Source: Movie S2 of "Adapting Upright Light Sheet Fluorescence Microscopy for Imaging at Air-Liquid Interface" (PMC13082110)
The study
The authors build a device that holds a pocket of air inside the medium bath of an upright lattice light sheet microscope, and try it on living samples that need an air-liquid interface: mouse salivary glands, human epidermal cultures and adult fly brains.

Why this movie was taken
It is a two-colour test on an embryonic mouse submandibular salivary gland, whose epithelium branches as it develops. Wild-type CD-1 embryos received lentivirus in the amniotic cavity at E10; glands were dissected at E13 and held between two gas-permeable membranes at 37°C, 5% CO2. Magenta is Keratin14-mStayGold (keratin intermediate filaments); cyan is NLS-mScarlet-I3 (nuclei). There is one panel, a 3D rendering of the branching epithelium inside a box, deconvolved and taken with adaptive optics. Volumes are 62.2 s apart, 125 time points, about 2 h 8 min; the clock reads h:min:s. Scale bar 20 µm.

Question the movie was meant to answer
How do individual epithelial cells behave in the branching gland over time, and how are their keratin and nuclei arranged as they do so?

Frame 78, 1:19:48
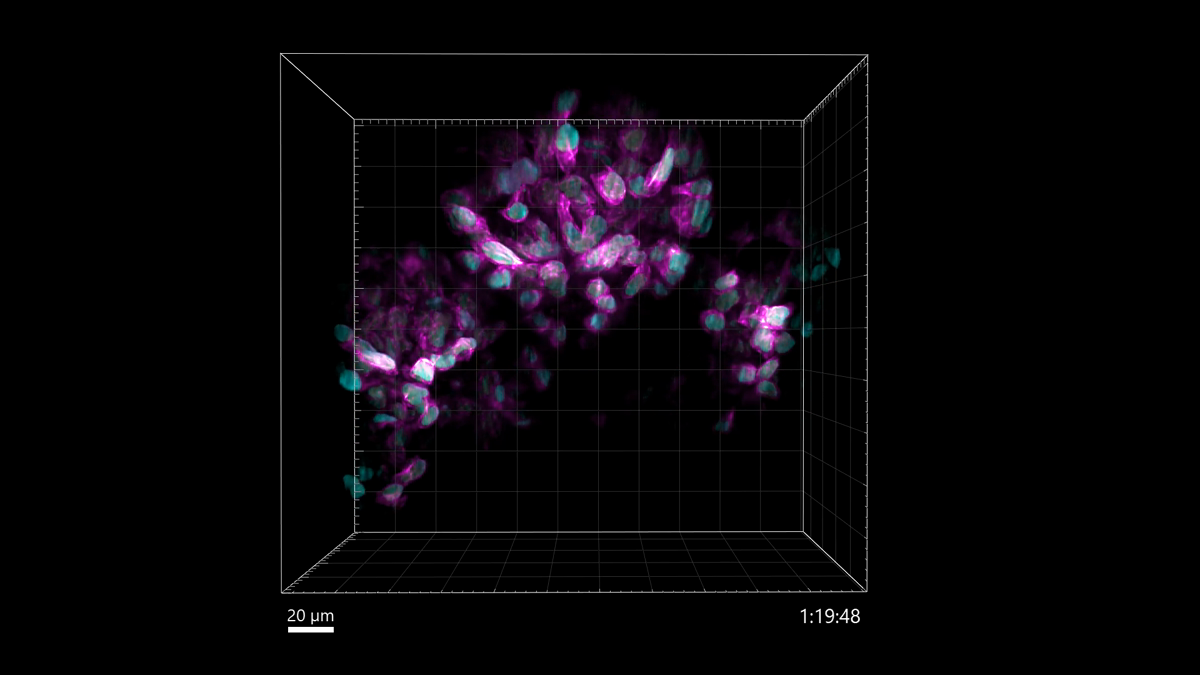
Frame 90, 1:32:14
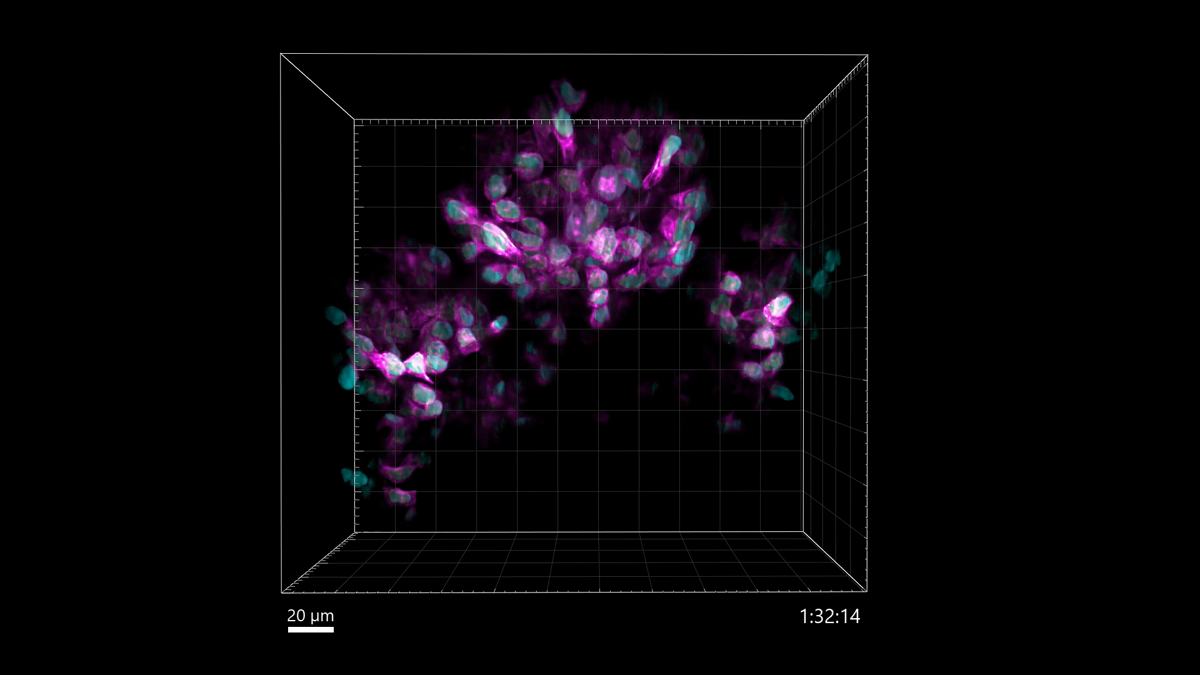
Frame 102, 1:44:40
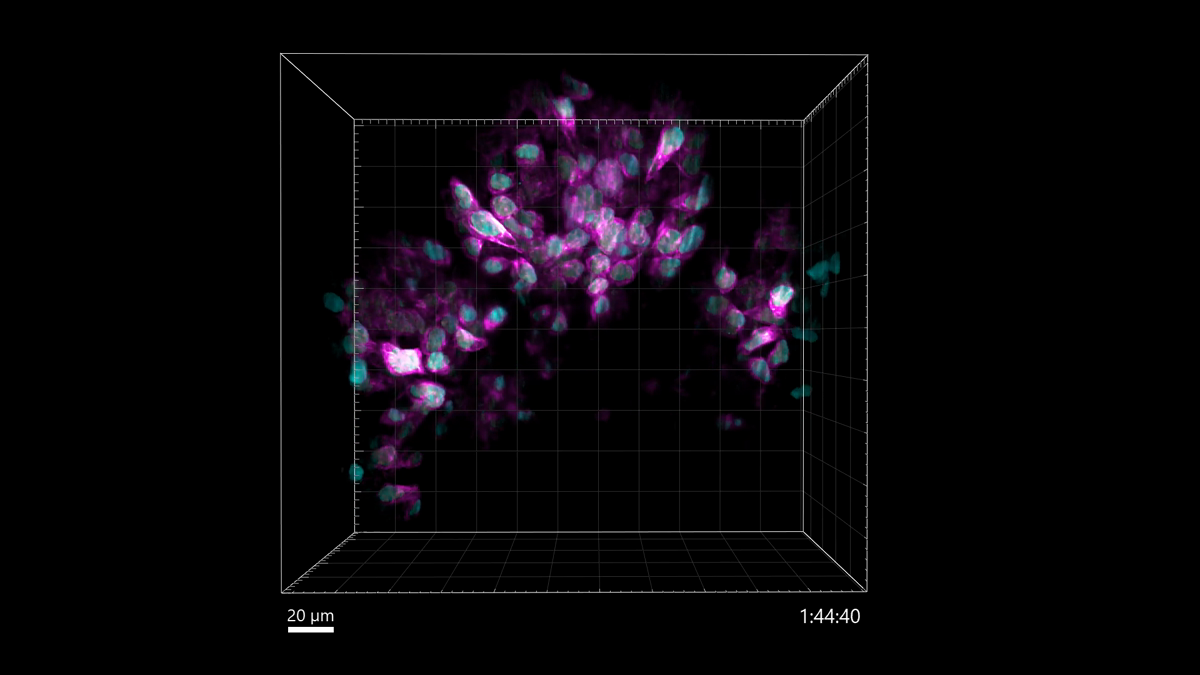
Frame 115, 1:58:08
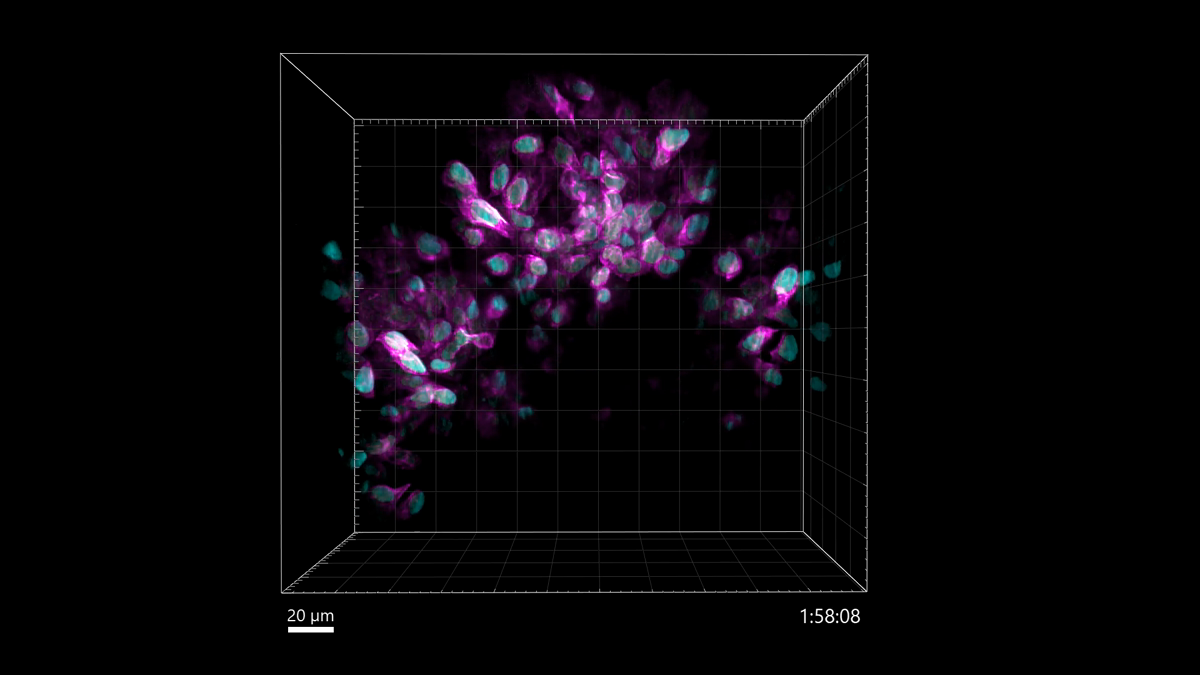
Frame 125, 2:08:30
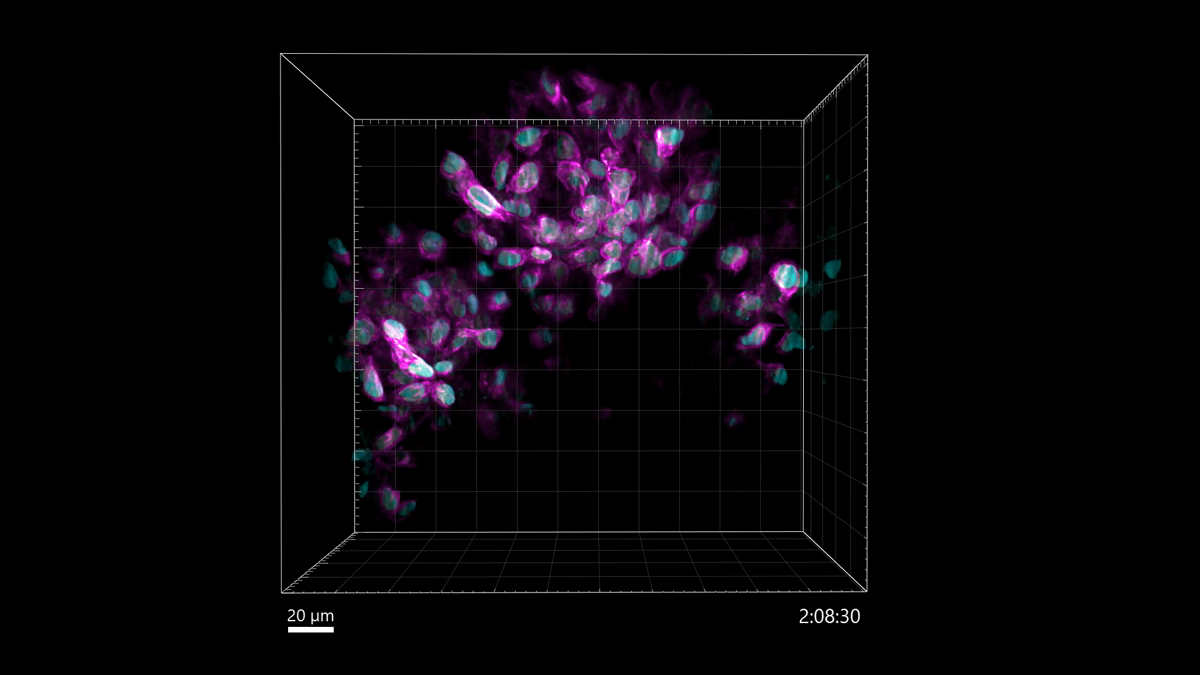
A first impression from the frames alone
A keratin-lined arm and knob form before the nucleus passes through. Frames: a keratin-rich lobe narrows to an arm with an almost NLS-free knob by frame 114; NLS signal then enters the arm, forms an hourglass and fills the knob by about frame 121-125. The path exists before the nucleus moves. Established: a nucleus is stiff and often limits passage through tight spaces, and intermediate filaments can couple to it. Inference: keratin may brace the path or transmit pulling force, or simply mark cytoplasm that went first. A smaller nucleus being revealed from behind is less likely given the continuous hourglass.

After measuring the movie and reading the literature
Keratin-lined knob forms before the nucleus enters
In one cell of a living mouse salivary gland, a keratin-lined arm and knob formed first, and only afterwards did the nucleus squeeze through the narrow neck to fill the knob, leaving a bright strand of keratin in the neck behind it.

Cells in an embryonic salivary bud are crowded and change place by squeezing between one another. The first reader picked one cell at the edge of the left bud in which keratin seemed to go ahead of the nucleus. That sequence is there, in one measured cell. What cannot be tested here comes first: there are no single planes, no membrane marker and no perturbation, so neither the constriction nor any force from keratin is shown.

From about frame 92 the cell carries a keratin-rich lobe facing the central bud. By frame 112 the lobe reaches about 10 µm past the nuclear front. It narrows into an arm with a round, keratin-rimmed knob free of nuclear signal up to frame 116, by which time the knob has nearly its final keratin. A nuclear beak enters at frames 113-114; from 117 to 122 the nucleus is an hourglass with a neck about 2-2.5 µm high; at 123 all of it is in the knob. Projected nuclear signal before and after agrees within 4%. A neighbour near the old position was already separate. Bleaching, repeated frames and bleed-through do not explain it.

The keratin strand in the neck hardly changes, falling 15% in sum while the nucleus passes. The keratin balance round the nucleus turns from front to back mainly because the nucleus moves past it. Most keratin is not left behind: the knob still holds more than the neck.

The paper reports cells crossing narrow spaces with keratin generally trailing, and shows an earlier cell in the same bud. That cell has a short keratin tip in front by eye, but my measurements of it failed or gave a balance near zero. A third squeezing nucleus has too little keratin to score. Across fast-moving nuclei only 39% of intervals have more keratin ahead (n=94), and the same index does detect our event. So keratin-first is a real order in one cell, not a rule.

Protrusion first and nucleus second is known in cancer cells in channels; keratin cages and nuclear escape are known in cultured sheets. This is a new, clear case of a known kind. The simplest account is that cytoplasm, with its tagged keratin, went through first. Raw volumes, a cytoplasm marker and many counted passages would be needed to say more.

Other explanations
For the mechanism (exclusive, given the sequence):
1. Keratin only marks cytoplasm that went first: about 70%. For: tagged K14 is driven by an exogenous promoter; nothing here needs a mechanical role. Against: a bright bundle lines the neck throughout, which is not explained by uniform filling.
2. Keratin braces or anchors the path: about 18%. For: neck bundle nearly constant in place. Against: n=1, no perturbation.
3. Keratin squeezes the nucleus out of a cage: about 12%. For: K14 over the nucleus falls from 150 to 84. Against: knob keratin is still 27,105 afterwards; projection overlap; no stress readout.
For the sequence itself:
4. Second nucleus revealed by depth: about 4%. Against: continuous bridge, vacated source, conserved NLS, neighbour separately seen. Single planes unavailable.
5. Division or nuclear rupture: about 2%. Against: one body before and after, no condensation, no diffuse NLS in the knob ahead of the nuclear front.
6. Display, bleed or drift: about 2%. Against: bleed below 0.2, no jumps.
The knob could be a bleb (about 15%, compatible with the sequence); it is keratin-rimmed and lasts about 10 min, longer than typical blebs (established knowledge). Gentle compression by the mounting film (Figure S1) could favour confined shapes; not testable.

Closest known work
Nearest opened: PMC13082110 (source): same gland and bud, nucleus squeezing, keratin trailing. Left as new: one cell in which keratin visibly occupies the far side about 10 min before the nucleus.
PMC11338266 (passages opened): cancer cells send a protrusion through a hydrogel channel, it widens on the far side, then the nucleus deforms and crosses. Same order; differs: artificial channel, mesenchymal cells, no keratin passage returned by my word search.
PMC13558057 (passages opened): stretched epithelia, nucleus pushed out of its keratin cage. Differs: imposed stretch, no gap.
PMC4829867 (passages opened): K14 at the leading edge (as cited there) and as a cage round the nucleus in keratinocytes; suggests the cage helps pull the nucleus. Differs: flat culture, no constriction.
Abstracts only, not opened: PMC7067805, PMC10627833. Salivary live-imaging work on cells reaching the bud surface, recalled from memory, was not returned by searches 19, 20, 24, 29, 35 and is untested.

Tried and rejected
- My earlier statement that most keratin is left behind: rejected by fixed-box measurement (knob 27,105, neck 17,154 at f125).
- Keratin-first as a general rule: not supported. Survey of fast nuclei 39% leading, median -0.064, n=94; slower groups near zero. The index was then checked on this event and detects it.
- Event B lead, two automated attempts: first axis filled with neighbours' keratin; second axis missed the nucleus by several pixels, so its 4-12 µm leads are discarded, and its front-back index is about zero, -0.11 to +0.18. B therefore rests on the eye only.
- Clipped threshold mask, then watershed: both merge the neighbour during transit (f110-121), so conservation is judged only before and after.
- H2B movie: dense, no keratin, seen only as six whole frames.

